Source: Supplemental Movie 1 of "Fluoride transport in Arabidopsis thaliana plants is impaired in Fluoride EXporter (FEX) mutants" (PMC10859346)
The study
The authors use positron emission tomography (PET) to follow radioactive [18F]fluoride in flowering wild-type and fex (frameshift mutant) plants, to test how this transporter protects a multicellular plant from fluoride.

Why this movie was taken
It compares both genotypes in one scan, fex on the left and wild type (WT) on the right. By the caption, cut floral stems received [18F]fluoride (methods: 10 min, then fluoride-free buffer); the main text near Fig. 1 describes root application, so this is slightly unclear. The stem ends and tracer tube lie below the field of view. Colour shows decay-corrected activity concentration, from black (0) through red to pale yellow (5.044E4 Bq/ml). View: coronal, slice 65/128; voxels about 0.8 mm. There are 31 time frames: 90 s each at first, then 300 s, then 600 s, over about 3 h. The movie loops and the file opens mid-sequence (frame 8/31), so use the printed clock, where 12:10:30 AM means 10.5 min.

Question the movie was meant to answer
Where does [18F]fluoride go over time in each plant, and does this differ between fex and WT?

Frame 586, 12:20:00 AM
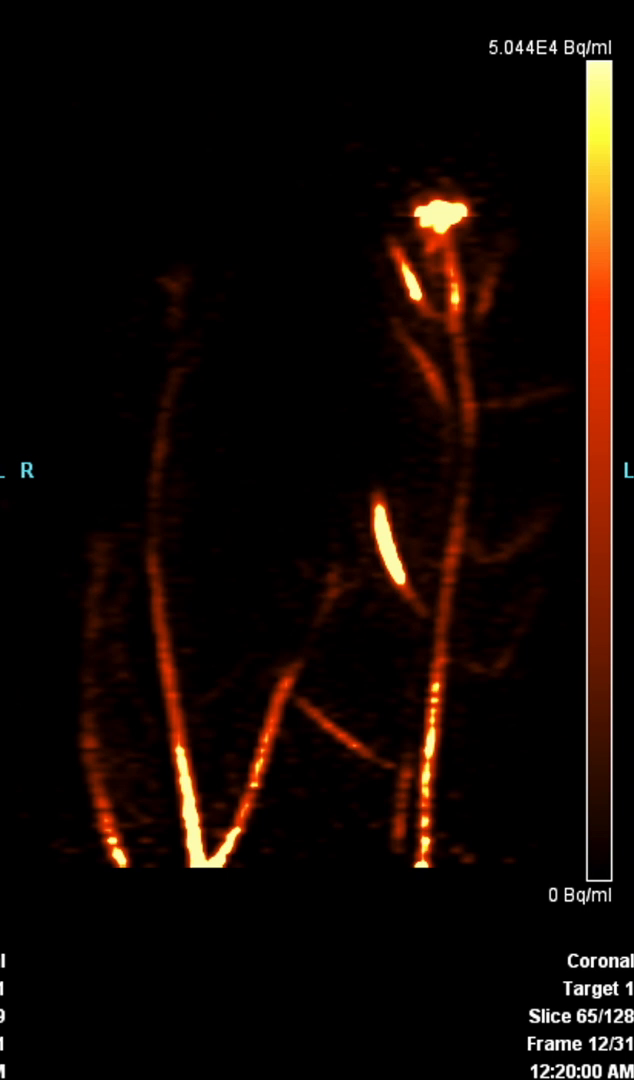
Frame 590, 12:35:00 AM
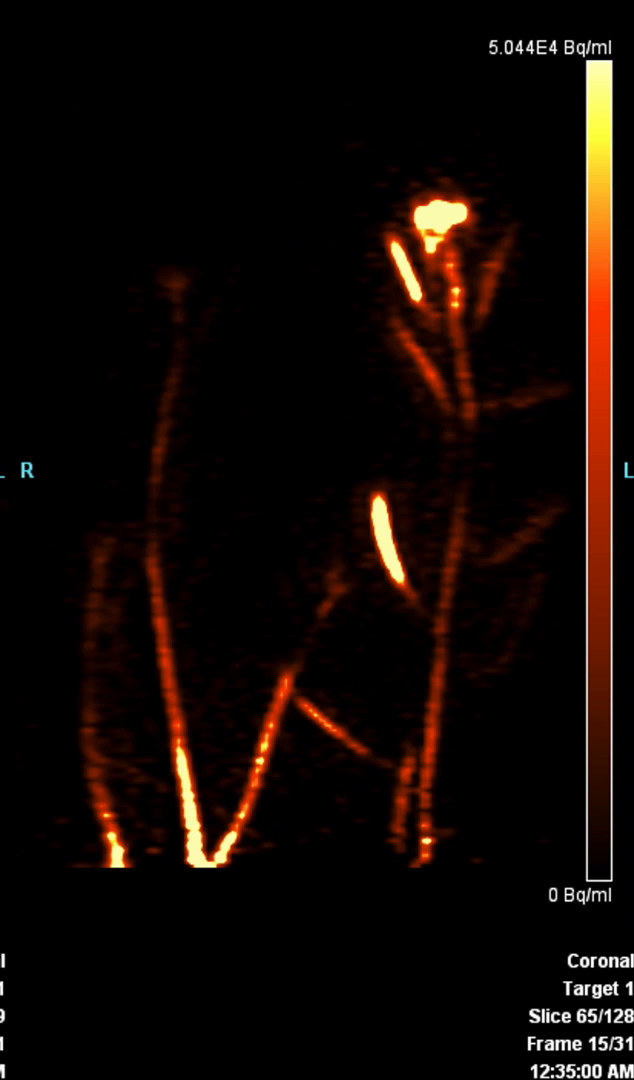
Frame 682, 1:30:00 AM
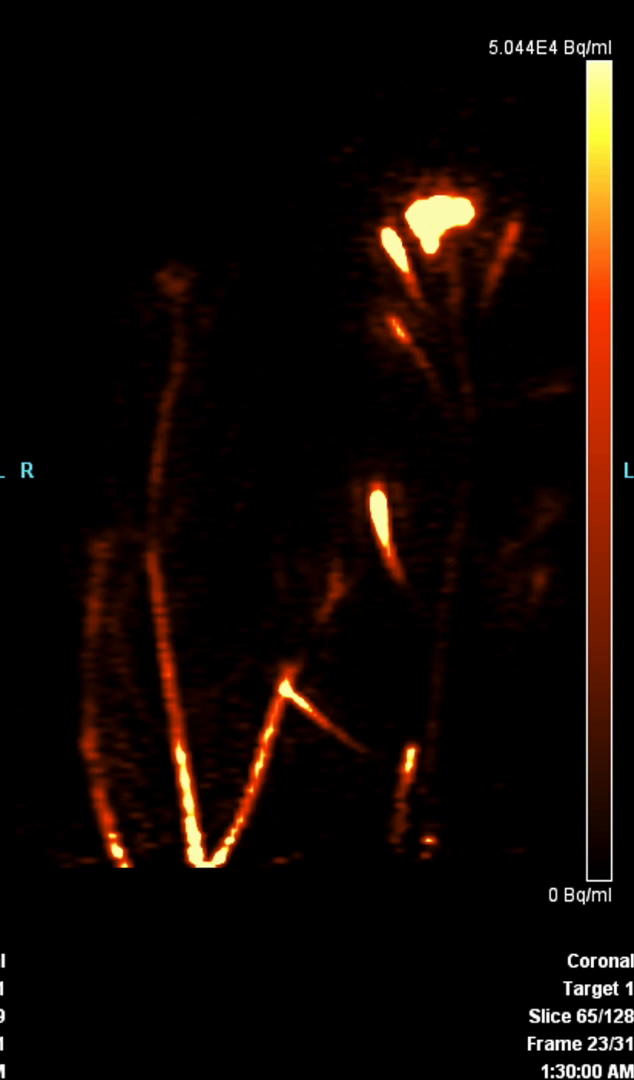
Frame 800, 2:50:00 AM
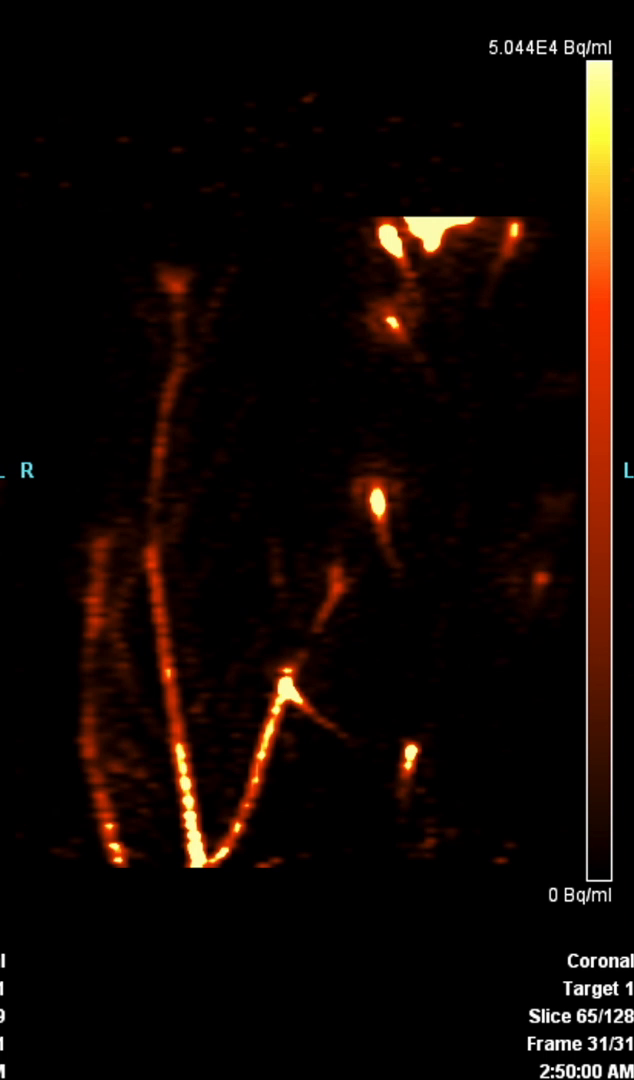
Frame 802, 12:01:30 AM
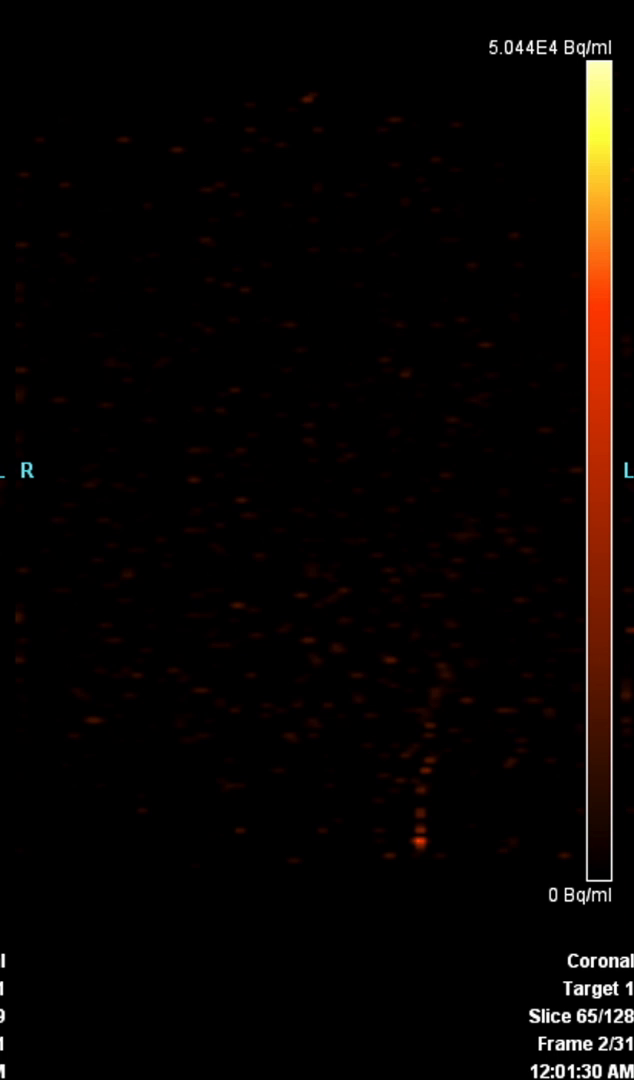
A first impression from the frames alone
Wild-type side organs clear from base to tip and leave compact end spots over hours. Seen: from about 35 to 170 min several wild-type side organs empty at their attached end first, and activity contracts into spots at their far ends, each on its own schedule, although the main stem is almost empty by 70-90 min. The same order repeats in the second loop. Inference: each organ behaves like a slow column with its own sap flow or its own rate of uptake and release, ending where water leaves. Tips, margins or hydathode-like sites could be acting as fluoride dumps away from living tissue. The uneven drain times might also report relative transpiration of individual organs.

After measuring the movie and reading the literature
Fluoride creeps to the tips of seed pods
In one normal Arabidopsis flower stalk, all nine seed pods that could be measured lost fluoride from their base and gained it at their tip over two to three hours, far more slowly than fluoride climbs the stem.

Two cautions first. The cause could not be tested from this movie, and the total signal inside the imaged slice falls in seven of nine siliques (16-61% between 35 and 170 minutes), so simple redistribution is not proven.

A cut Arabidopsis flower stalk received radioactive fluoride for ten minutes, then clean buffer. The first reader saw side organs of the wild-type plant empty from their attached ends until spots remained. This is real. The photograph in Fig 1a shows that the organs are siliques, the seed pods. One strand that seems part of the mutant is a wild-type silique whose tip touches a mutant branch.

I converted colour to intensity and followed each organ over time. In nine of nine wild-type siliques, all on one plant, the base lost signal and the tip gained it. In the seven scored along their length, peak times by quarter run from base to tip, with some ties. The clearest, silique B, peaks at 25, 35, 55 and 170 minutes. The shift is roughly 0.02-0.06 mm/min, against about 22 mm/min reported for the stem. The stem peaks together at 12-14 minutes and washes out. Rank correlations alone do not prove travel, since stems also score fairly high.

Drift is small, weak unsaturated siliques behave alike, and Fig 1b, made from all frames, shows the same bright tips. A second plant in Fig S2a shows the end state only.

The likeliest cause, an inference, is that fluoride rides the water stream and collects where it ends, as known for leaf tips. The falling totals may come from saturated tips or tips lying partly outside a 0.8 mm slice; the paper's own curves show no clearance from siliques (Fig 4c). Some real loss remains possible. A hydathode-like dump and differing transpiration between pods have no evidence here; the two cleanest pods empty at similar rates.

The paper plots siliques as slowly filling organs and pictures their bright tips, but I found no description of movement inside them. If its measuring regions lay on the tips, part of that slow filling would be transit within the pod: in silique B the tip third rises 3.3-fold from 20 to 130 minutes while its total peaks near 35. The nearest other paper I opened, PMC4359769, covers Brassica stems and leaves.

Mutant siliques show no tip clubs in Fig 1b, but in the movie they are near background, so a role for the transporter inside the fruit is untested. The raw 3D scans would settle most of this.

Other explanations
1. Base-first loss from the organ plus separate tip binding. About 15%. For: in-slice totals fall in 7 of 9. Against: mid-organ signal rises and then falls (clear in A, B, E; weak in D, F); paper's curves show no clearance.

2. Slice or drift artefact as the whole cause. About 4%. Against: perpendicular centroid shifts up to about 1.4 px in siliques, fixed-structure shift 0.25 px; all-frames Fig 1b shows tip clubs on most WT siliques. The slice does affect totals.

3. Display saturation as the whole cause. About 2%. B, D, F, H, I are almost unsaturated and show it.

4. Phloem carriage or diffusion. About 9%. Plain diffusion would widen the band; phloem untested.

5. Hydathode-like tip as fluoride dump. About 5% as main cause: no anatomy, guttation or surface measurement; filters under the terminal flower caught no radioactivity.

6. Drain times report each silique's transpiration. Cannot tell; not measured, and the cleanest pair, B and D, do not differ clearly.

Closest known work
PMC10859346 (source, opened): same plant and movie; whole-organ silique accumulation, leaf-tip remark, bright silique tips in figures. Left as new: the within-silique base-to-tip time course.

PMC4359769 (Converse 2015, opened, passages read), nearest other paper: [18F]fluoride PET in Brassica oleracea, 2.2 cm/min stem bulk flow, washout and trapping. Same tracer and xylem logic; stems and leaves for 60 min, no fruit and no slow band in the passages read.

Fluoride reaching leaf tips with the transpiration stream (Jacobson 1966, Elloumi 2005, Hong 2016) is known to me only as cited in the source; not opened. Same principle, other organ.

PMC11879333 (listing only): tipburn and marginal necrosis by fluoride.

Ten searches of open titles and abstracts listed no xylem tracer followed along an Arabidopsis silique; this is a limited search.

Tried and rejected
Peak-time rank correlation as proof of travel: dropped, since stems also score 0.66-0.86; quarter peaks and late/early ratios used instead. Conservation of label inside each silique: not supported in one slice (falls in 7 of 9). Short paths for G, H, I: they missed the tips and were redone. Labelling strand G as a fex organ: wrong. Drift and saturation as sole causes: rejected. fex siliques as negative control: too faint. Second loop as replicate: same data. Uneven schedules as transpiration readout: not shown. Rear-edge thresholds: noisy.

